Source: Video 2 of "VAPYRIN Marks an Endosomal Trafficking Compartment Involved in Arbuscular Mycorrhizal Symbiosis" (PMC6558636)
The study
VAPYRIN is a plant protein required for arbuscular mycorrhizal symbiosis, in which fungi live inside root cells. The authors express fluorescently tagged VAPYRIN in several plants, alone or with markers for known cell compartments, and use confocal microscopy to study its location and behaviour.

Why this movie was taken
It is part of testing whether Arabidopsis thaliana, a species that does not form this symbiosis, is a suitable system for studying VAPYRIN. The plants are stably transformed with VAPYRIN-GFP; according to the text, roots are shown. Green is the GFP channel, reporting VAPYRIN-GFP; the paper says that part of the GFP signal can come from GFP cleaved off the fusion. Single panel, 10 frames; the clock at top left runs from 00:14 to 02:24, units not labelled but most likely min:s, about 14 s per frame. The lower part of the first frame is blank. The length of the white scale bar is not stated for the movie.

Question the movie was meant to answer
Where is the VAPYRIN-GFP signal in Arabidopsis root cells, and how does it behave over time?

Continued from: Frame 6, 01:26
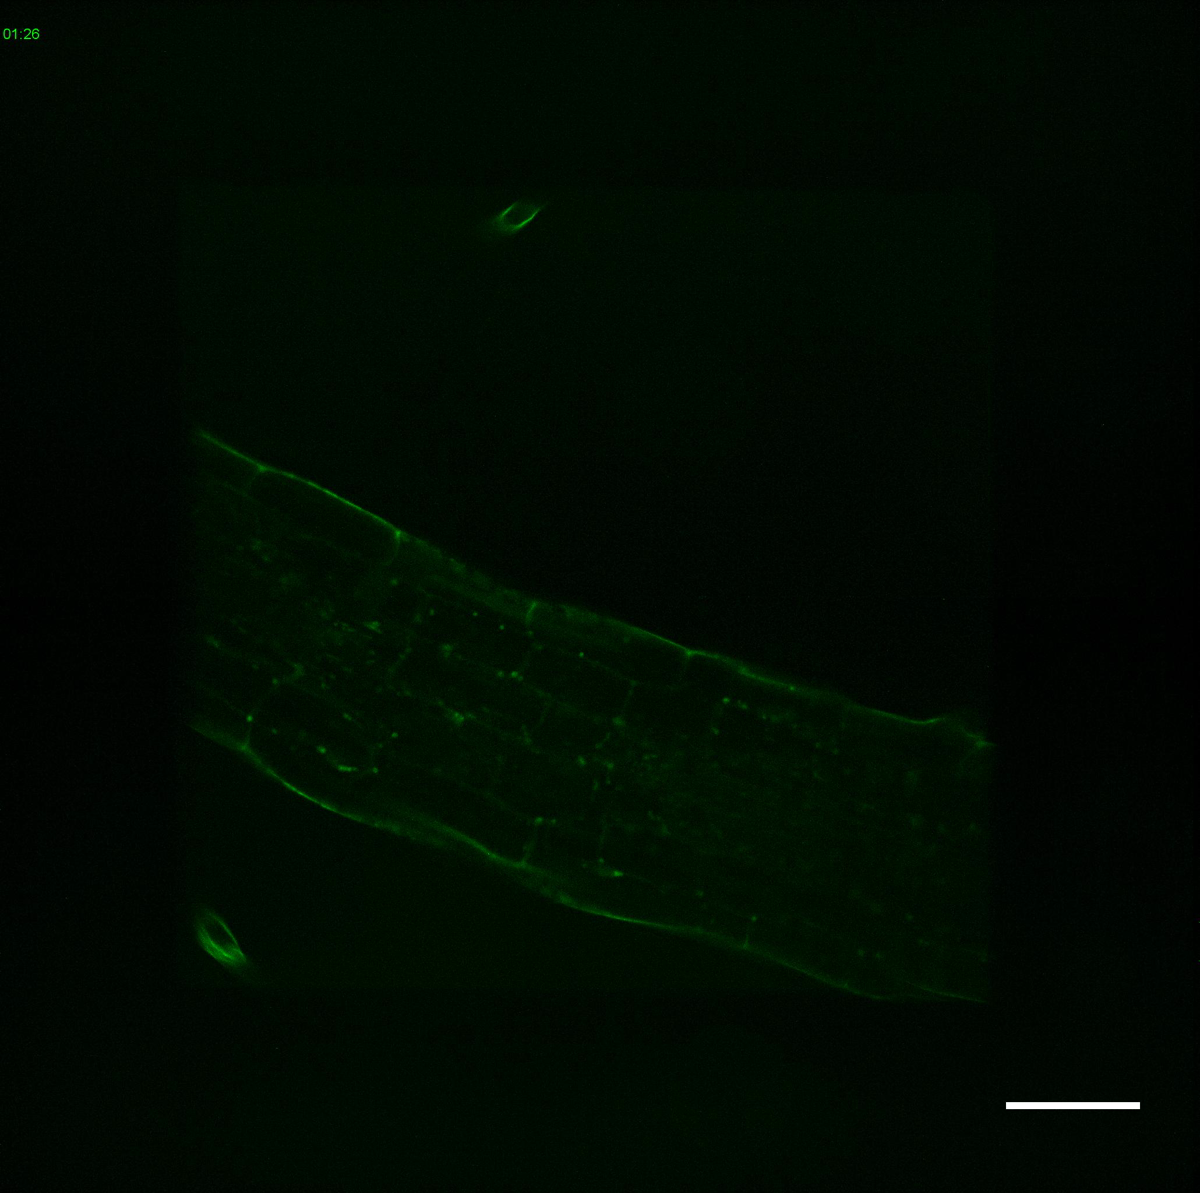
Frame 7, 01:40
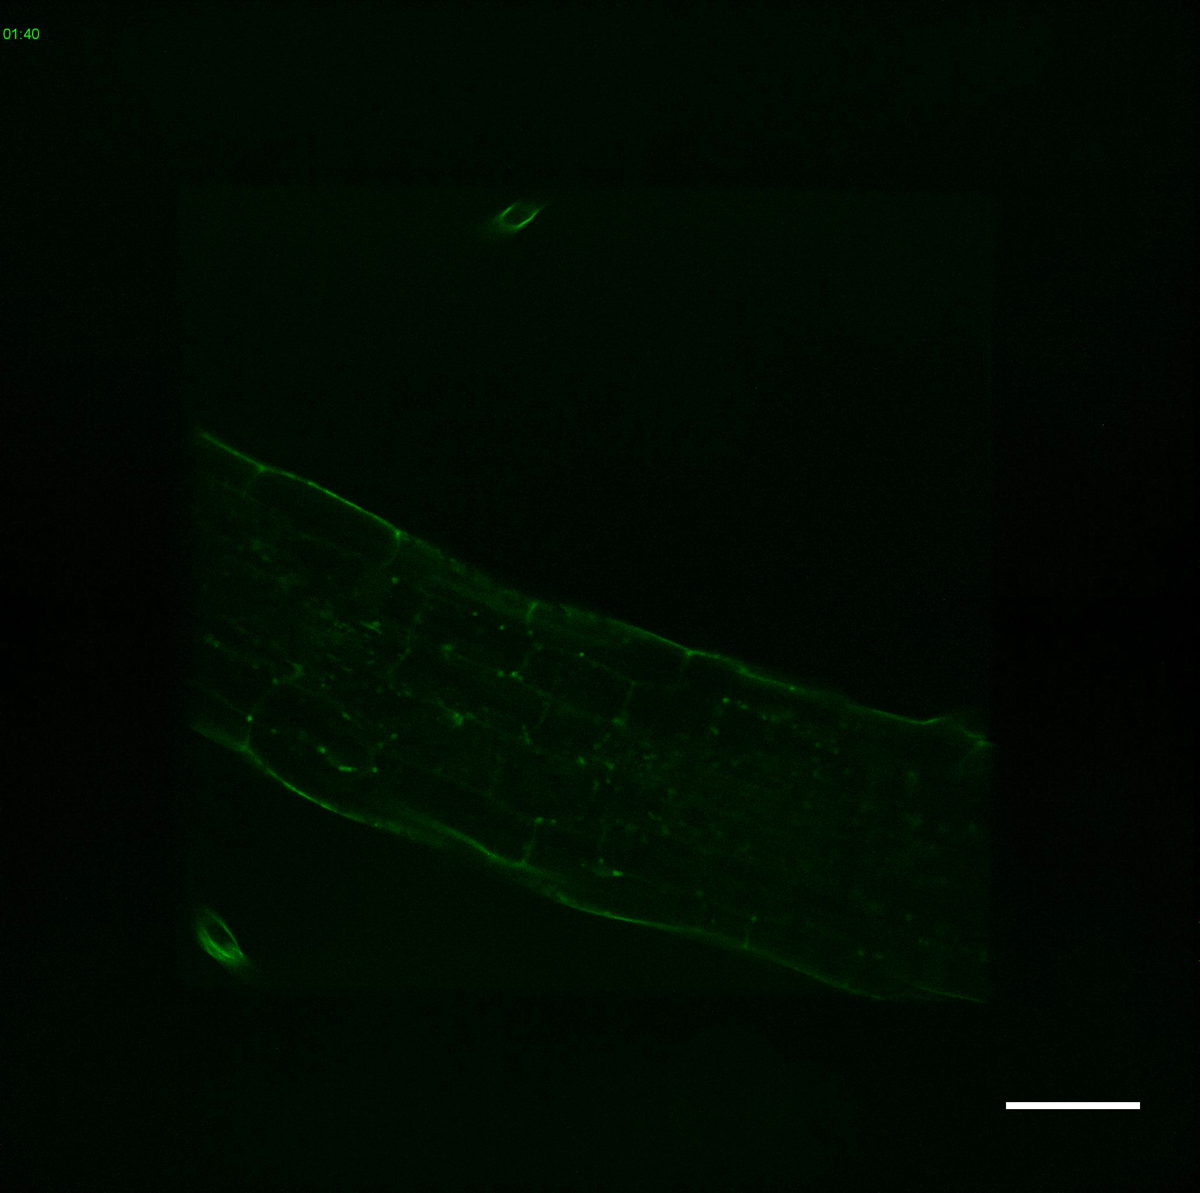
The root cells still keep their larger VAPYRIN-GFP bodies in place, now for about 86 s. Every body in the row near the lower flank, including the elongated one, returns to its position, as do the cross-wall pair and the two fixed dots beyond the row. The clump between files also stays, but one of its spots shifts slightly within it, so several bodies probably sit there together, held as a group rather than fused into one rigid mass.

The two-lobed body on the opposite border of the row's cell is slowing, having shifted less than in the previous scans. Near the outer files the wandering dot has almost vanished, while two fixed dots close to it are still sharp. A local loss like this fits a small body leaving the optical plane better than a focus shift of the whole root. Among the inner files most dashes and speckles persist, and a faint new spot appears at the edge of the rounded speckled patch. It may be another small body entering the plane, but one weak scan cannot exclude a fluctuation.

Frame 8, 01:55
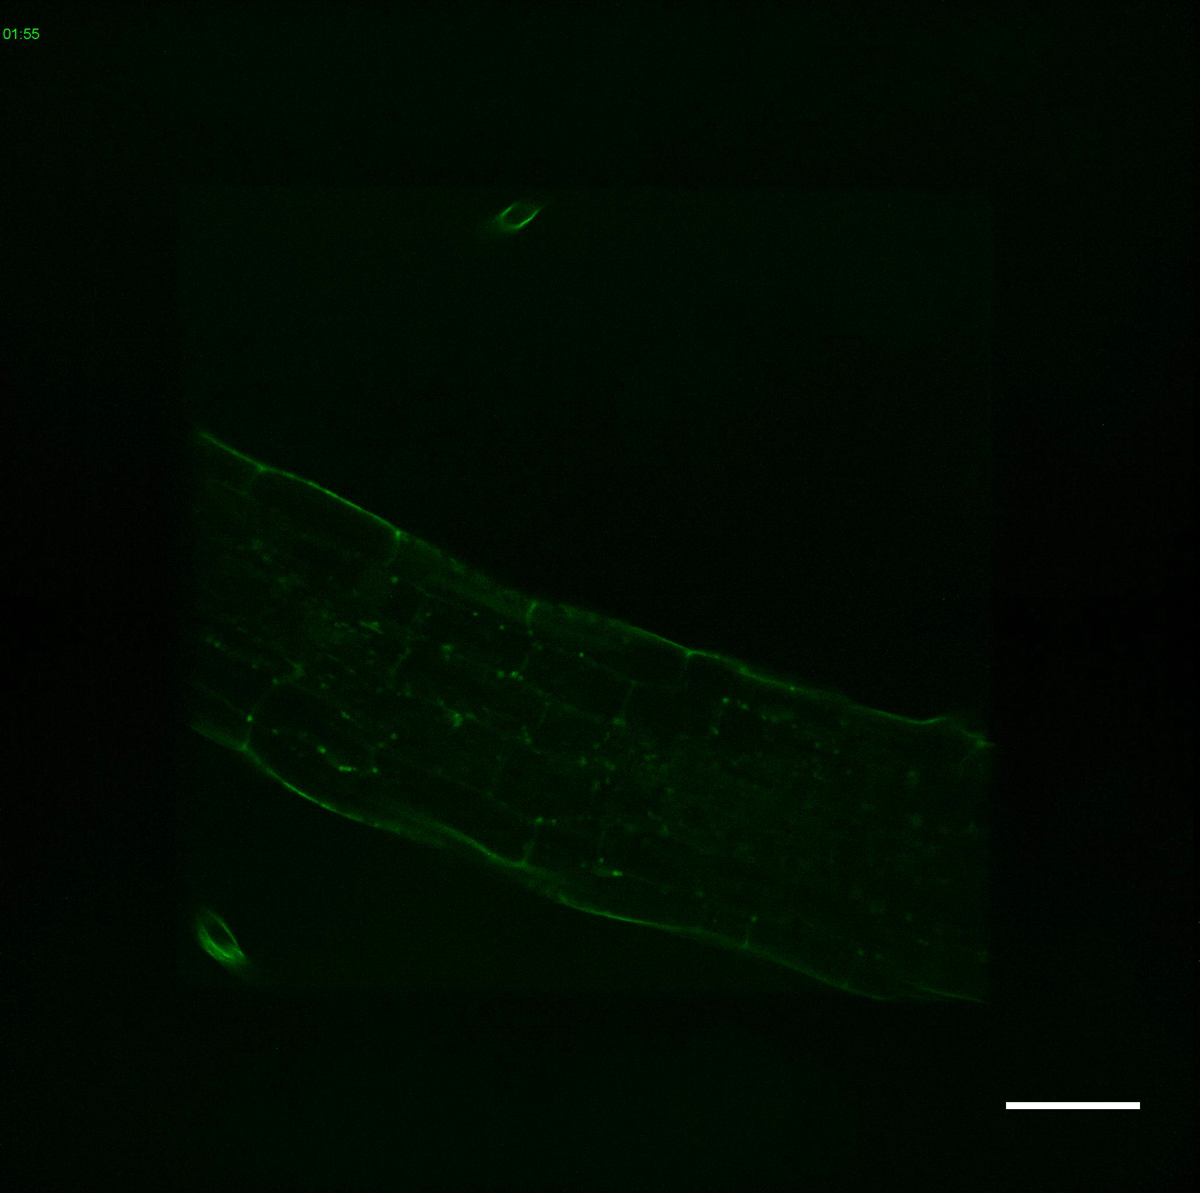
The root cells still hold their larger VAPYRIN-GFP bodies in place, now for about 101 s. The row near the lower flank, the cross-wall pair and the fixed dots beyond the row all keep their positions. The elongated body in the row keeps both ends, and its slight unevenness is within the noise, so nothing suggests fission. The spot inside the clump between files has moved a little further, so that the clump changes shape while staying where it is.

The two-lobed body on the opposite border of the row's cell has nearly stopped, so its creep was one slow, temporary run of about a minute. Near the outer files a dot is visible again beside the cell border, close to where the wandering one faded, which fits the same body returning to the optical plane. The faint spot at the edge of the rounded speckled patch is still there, almost unmoved, so it was probably not a fluctuation. Most inner dashes persist, so the mobile bodies remain a small minority.

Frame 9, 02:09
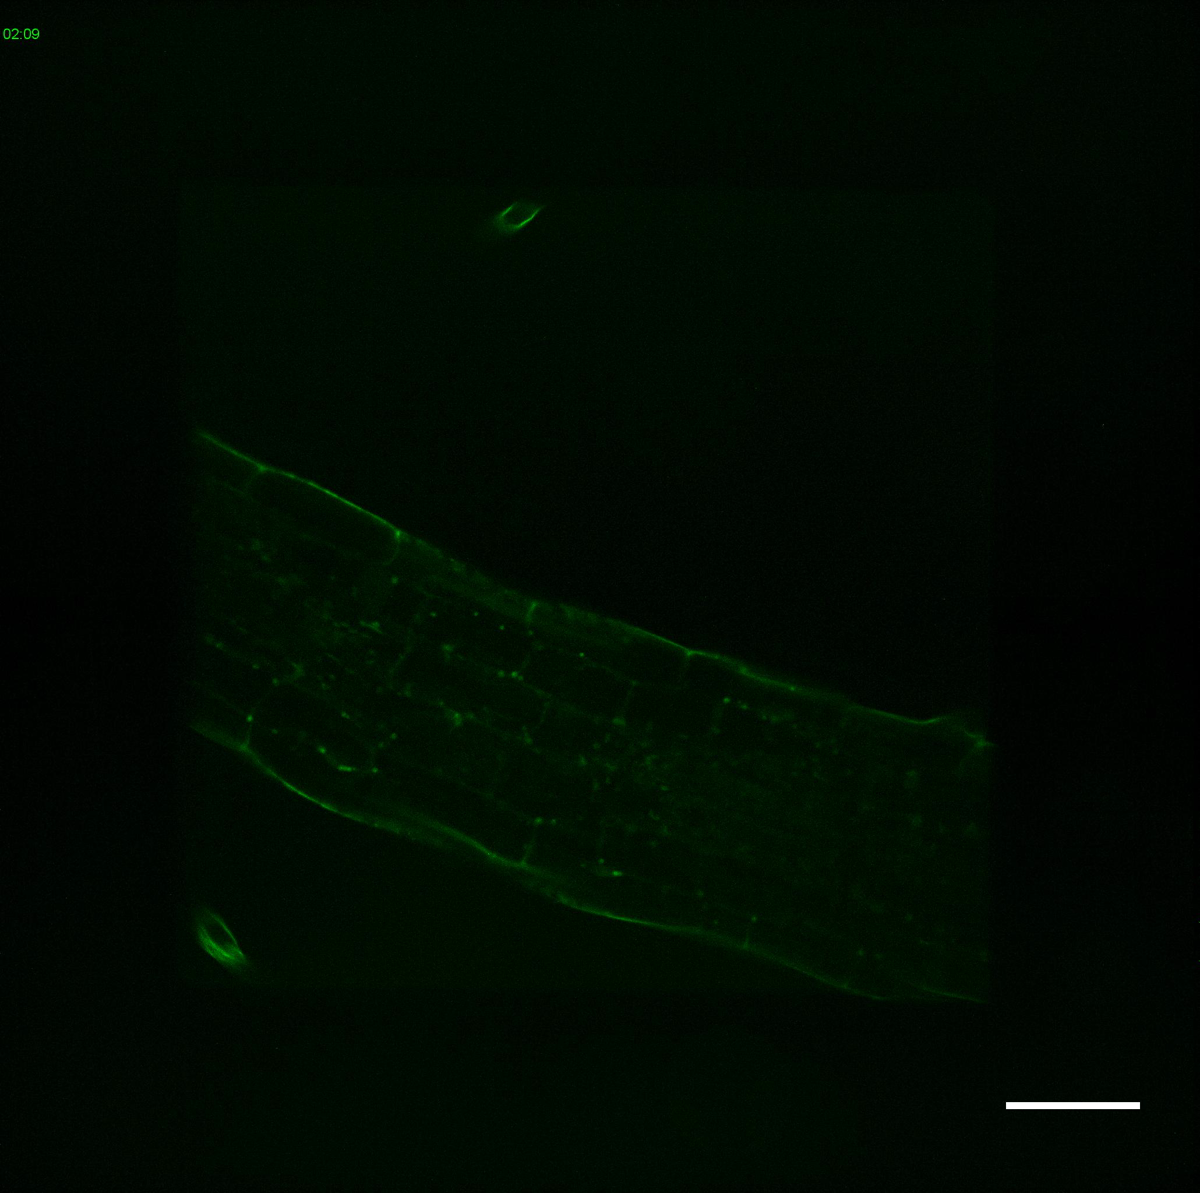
The root cells keep their larger VAPYRIN-GFP bodies in place, now for about 115 s. The row near the lower flank, the cross-wall pair, the fixed dots beyond the row and the clump between files have not shifted. The two-lobed body on the opposite border of the row's cell has almost come to rest at its new place, so a body can move and then be held again, which an anchor or a local obstacle could explain.

Near the outer files, the wandering dot is sharper than in the last scan and slightly farther from the cell border. That fits a small body moving sideways and in depth better than one arriving from afar.

In the inner files the speckled area changes more than in earlier scans. The spot at the edge of the rounded patch has brightened and shifted along that edge, while a pair of dots above it has changed outline. A small body probably starts to move there, perhaps within thin cytoplasm, while most other speckles stay; what drives it cannot be read.

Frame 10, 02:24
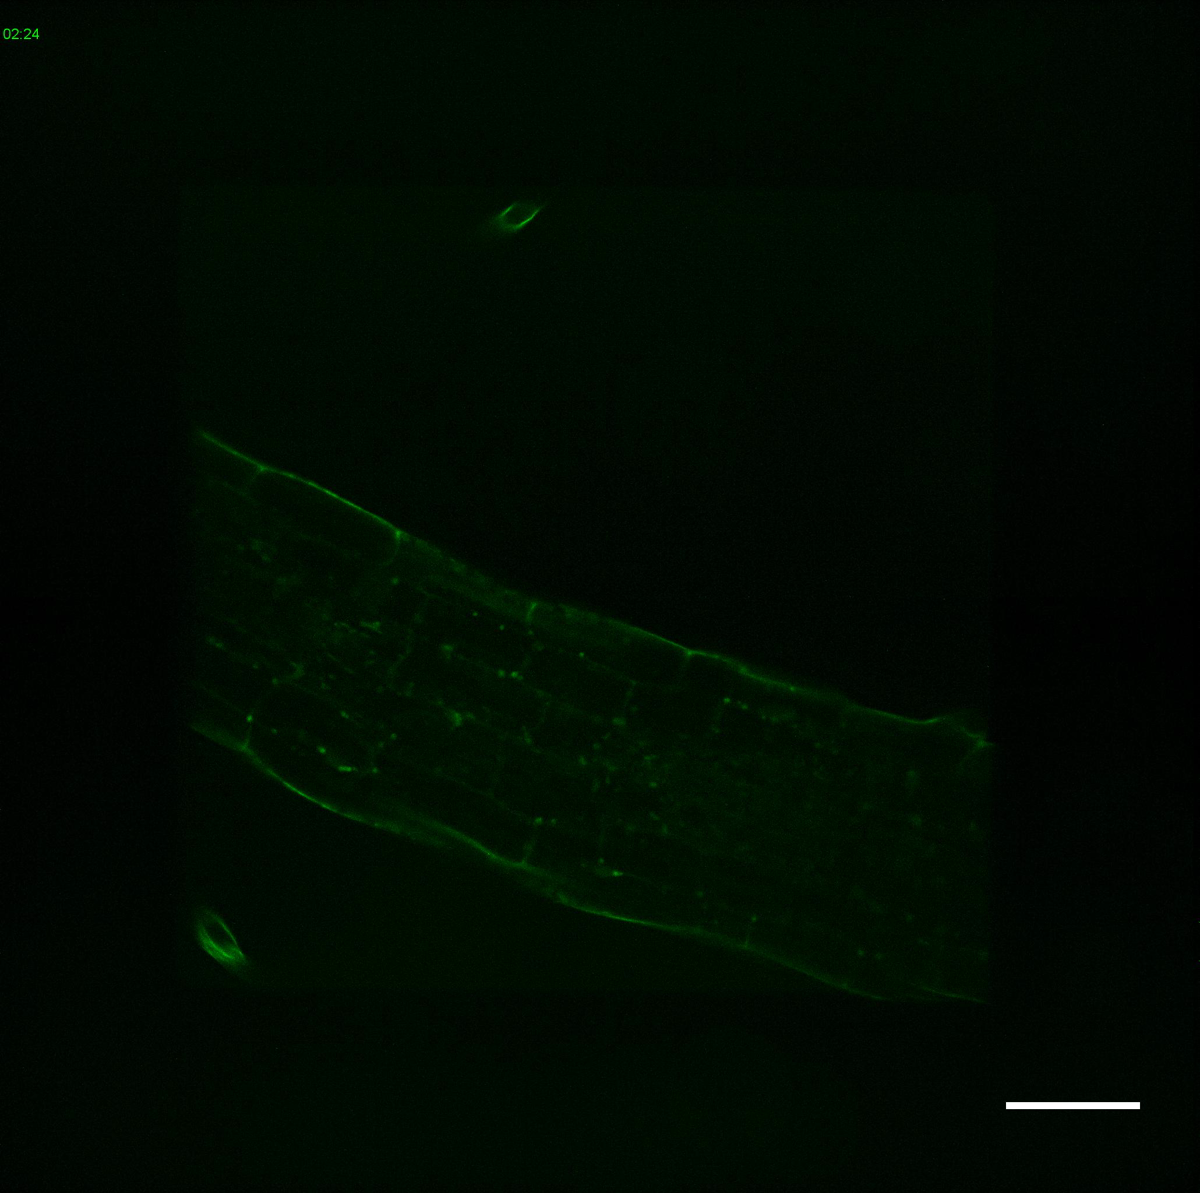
The root cells have held most of their larger VAPYRIN-GFP bodies in place for the whole movie, about 130 s. The row near the lower flank and the cross-wall pair end where they began, so these bodies are anchored, confined or simply inert. The clump between files also ends in place, though one spot inside it has shifted.

A few bodies do move. At the edge of the rounded speckled patch, the brightening spot has travelled farther in the same direction than in the previous interval, so this looks like a short directed run. The two-lobed body on the opposite border of the row's cell rests a little way from its start, and the wandering dot near the outer files has left the optical plane again while its neighbours stay sharp. Their separate paths rule out root drift.

VAPYRIN-GFP can therefore form discrete bodies in Arabidopsis without the fungus. In Medicago root hairs, by contrast, VAPYRIN-GFP formed no such dots without rhizobia (PMC6599036), so high expression may contribute here. Whether these are endomembrane compartments or aggregates would need co-labelling with compartment markers, and faster imaging would show how the few mobile bodies travel.

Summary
In mature plant cells, a large vacuole usually confines the cytoplasm to a thin layer, where organelles ride myosin along actin or sit anchored to the endoplasmic reticulum or plasma membrane. In this Arabidopsis root, which lacks both the fungus and its own VAPYRIN, VAPYRIN-GFP was in discrete bodies from 00:14 (clock probably min:s), many beside cell borders, while most cell interiors stayed dark. To 02:24 most bodies kept their positions and spacing, including a row in one cell near the lower flank and a pair beside a cross-wall; of 27 brighter bodies that could be followed, 22 shifted by less than 2% of the scale bar. Something holds them, or they are inert aggregates. A few moved. A two-lobed body crept along a cell border, mainly from 00:43 to 01:40, and then nearly stopped, ending about 8% of the scale bar from its start. A dot near the outer files, probably one body, wandered sideways and in and out of the optical plane from the first scan, sharp at 00:14, 01:26 and 02:09. A spot at the edge of a rounded speckled patch appeared at 01:40 and ran along it from 01:55 to 02:24. The other weak speckles and dashes largely persisted. No fusion or fission was seen.

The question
The movie answers the question partly. Location is fairly clear: every frame shows VAPYRIN-GFP in discrete bodies, and the complete scans from 00:28 onward show them along both flanks. The fainter outline signal cannot be assigned among cytoplasm, cleaved GFP, plasma membrane and wall autofluorescence, and one faint rounded area may be a nucleus. For behaviour, comparing 00:14 with 00:43, 01:26 and 02:24 shows that most bodies stay put for about 130 s. Slow movement of a minority is visible at 00:43–01:40 and 01:55–02:24, but fast runs could be missed at 14 s per scan. In the N. benthamiana leaf cells of Movie S1, scanned at the same interval, nuclei are bright and bodies in some regions change places at every scan, so such rearrangement would have been recognisable here. Without compartment markers, the movie cannot tell endomembrane compartments from aggregates.

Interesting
A body could creep for about a minute and then rest, beside neighbours that never moved. If the bar is 50–100 µm, its speed was about 0.1 µm/s or less, against 0.6–1.5 µm/s for Golgi bodies and other organelles in tobacco leaf (PMC4591342). Slow drift of local cytoplasm, a hindered motor, or release from and return to an anchor could explain it. I am confident of the movement, not of its cause. Imaging several times per second, with actin or myosin inhibitors, would test this.

Many fixed bodies lie beside cross-walls and other cell borders. They could be tethered to cortical endoplasmic reticulum or plasma membrane, although cytoplasm squeezed there by the vacuole could produce the same pattern. The placement is clear, its cause is not. Co-imaging those membranes, and measuring whether bodies are enriched beyond the available cytoplasm, would help.

The bodies form here without any microbe, whereas in Medicago root hairs VAPYRIN-GFP dots appeared only after rhizobial inoculation and were then mostly static (PMC6599036). High expression may drive assembly in Arabidopsis, or a conserved partner may suffice; the movie cannot decide. Comparing lines with different expression levels, with photobleaching to see whether the bodies exchange protein, would test it.

